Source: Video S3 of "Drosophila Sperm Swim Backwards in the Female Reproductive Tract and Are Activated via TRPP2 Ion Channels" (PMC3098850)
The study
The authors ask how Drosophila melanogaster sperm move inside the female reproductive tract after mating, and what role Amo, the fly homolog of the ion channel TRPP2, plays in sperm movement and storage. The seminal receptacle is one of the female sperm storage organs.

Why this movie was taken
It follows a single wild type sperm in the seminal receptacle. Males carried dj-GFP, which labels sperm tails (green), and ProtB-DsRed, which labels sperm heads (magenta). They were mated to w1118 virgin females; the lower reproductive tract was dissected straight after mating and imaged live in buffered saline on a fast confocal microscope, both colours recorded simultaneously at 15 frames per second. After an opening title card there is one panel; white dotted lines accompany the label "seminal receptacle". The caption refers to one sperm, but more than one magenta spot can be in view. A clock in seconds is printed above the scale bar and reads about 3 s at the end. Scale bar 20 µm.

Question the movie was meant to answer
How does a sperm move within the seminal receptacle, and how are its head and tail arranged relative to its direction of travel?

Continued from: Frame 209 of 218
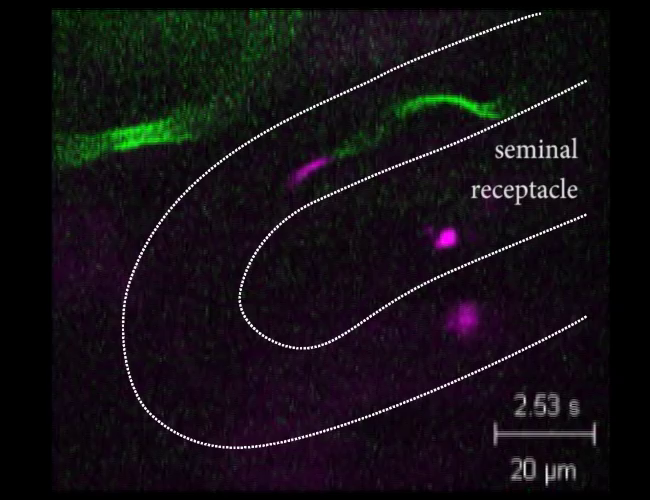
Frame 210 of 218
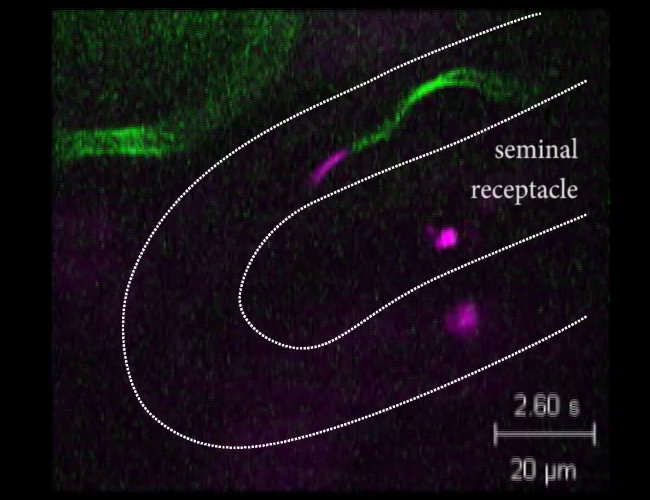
The sperm keeps running tail first while a bend in its visible flagellum deepens and moves along with the cell. In 67 ms the ProtB-DsRed head advances about 4 µm, or 55–60 µm/s, with its free tip trailing, so speed is roughly unchanged.

The dj-GFP tail's crest swings about 3 µm toward the outer wall and moves about as far from the head's starting position as the cell travels, leaving its distance from the head almost the same. No headward wave shows in this step; dynein sliding is probably building curvature locally. Pull from tail out of view could keep the cell moving, but a bend advanced by about one full cycle between images would look the same, so this does not show that the visible tail gives no thrust. The head tilts more steeply, as if the growing bend turns it.

Tail next to the head has sharpened while tail beyond the crest blurs. A headward out-of-plane bend could do that, but one step cannot separate it from simple rolling or tilting of the flagellum.

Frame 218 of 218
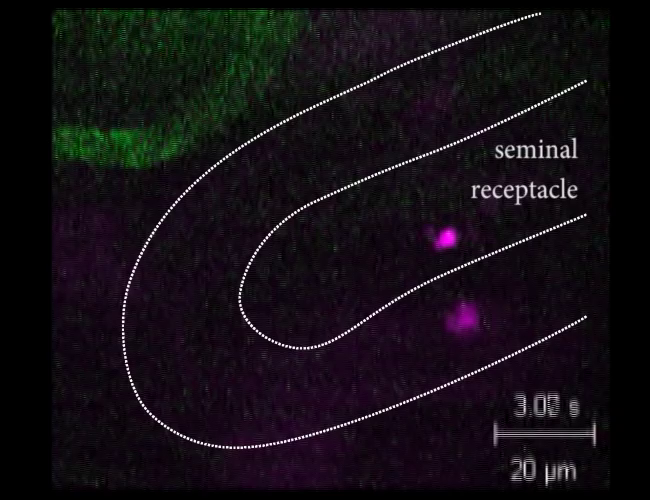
The sperm completes its tail-first run by leaving the optical section. Its ProtB-DsRed head moves about 25 µm farther along the far arm by roughly 3.0 s, near 60 µm/s, its free tip still trailing. The head stays bright until about 2.67 s, then fades within a third of a second. The receptacle's stationary spots keep their place and brightness, so the focal plane has not shifted, and so abrupt a loss is not bleaching; the cell has probably moved to another depth.

The dj-GFP crest flattens by 2.80 s and a blurred outward arc lies close to the head at 2.87 s, so bending continued. Tail beyond the crest blurred before the head faded, so the head was probably following its tail out of section, making the out-of-plane bend I considered unnecessary here. The bundle of tails beyond the wall also blurs and fades by the end, so neighbouring tissue or its sperm moved while this stretch of receptacle held still.

Over 3 s the head trailed without any sustained reversal. That supports flagellum-driven backward swimming, though the direction of the waves is unresolved and flow in the lumen is not measured. Amo's role is untested without mutants, and the outline does not show whether the sperm headed toward the blind end or the uterus.

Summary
A fly sperm's flagellum, over a hundred times longer than its head, is its motor: dynein sliding bends it, and the bends push on fluid and perhaps the receptacle wall. From 0 s (frames 121–161), the ProtB-DsRed head lay in one arm of a hairpin, with the dj-GFP tail running ahead around the bend. The tail drew the head along at up to 30 µm/s, with pauses near 0.3–0.4 and 0.7 s (frames 166–176). Steadier travel from about 0.8 s quickened to 60–70 µm/s by 1.8–1.9 s and 80–90 µm/s by 2.13 s, then eased to 50–60 µm/s. The head left the optical section between 2.67 and 3.0 s after about 130 µm. Two stationary spots in the DsRed channel, probably tissue autofluorescence rather than other heads, show that the receptacle did not move, so wall contraction is an unlikely driver; flow in the lumen is not measured, but the constantly changing bends favour the flagellum. The bends sometimes seemed to run headward and sometimes drifted with the cell, and about nine-tenths of the tail was out of view, so where the thrust arose is unknown.

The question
The movie clearly answers the arrangement question for this one cell. The sperm moves tail first along the receptacle: its tail leads, its head follows with the free tip trailing, and it never visibly turns around. Frames 161, 179 and 199 (0, 0.93 and 2.00 s) show the head passing from one arm through the hairpin in its tail's wake; frame 218 shows only that it has gone.

How thrust is made is not answered. Headward waves are suggested around frames 169–176 and 196–204, but in other work fly sperm tails beat about 12–13 times a second (PMC10786823). At 15 images per second such a beat would look like 2–3 per second with its waves reversed, and some crests here jump by about half their spacing between images. Amo's role, and whether the sperm was heading toward the blind end or the uterus, are not answered.

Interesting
The sperm sped up several-fold while rounding the hairpin. This could reflect faster beating, perhaps through calcium entry, or less drag once the head cleared the curve. The speed change is clear, its cause a guess. Imaging at 200 or more images per second with a calcium reporter, in straight and curved segments and in amo mutants, would separate these.

Bends sometimes drifted in the cell's direction (around 1.3–1.7 and 2.6 s), either because distal tail tows the near-head region or because the beat was sampled near its own rate. The drift is measured; towing is only a guess. Faster imaging would come first; then bleached marks on the tail would separate sliding from wave travel, and laser-cutting the tail at different distances would locate the thrust.

In the companion amo mutant movie a sperm also travels tail first, so backward swimming itself does not need Amo. Yet mutant sperm fail to reach storage in other work (PMC7802972). I am sure of the arrangement in that one cell, and only guess that Amo sets the vigour or guidance of the beat rather than which end leads. Matched tracks from many wild type and mutant sperm in the same part of the tract would tell.

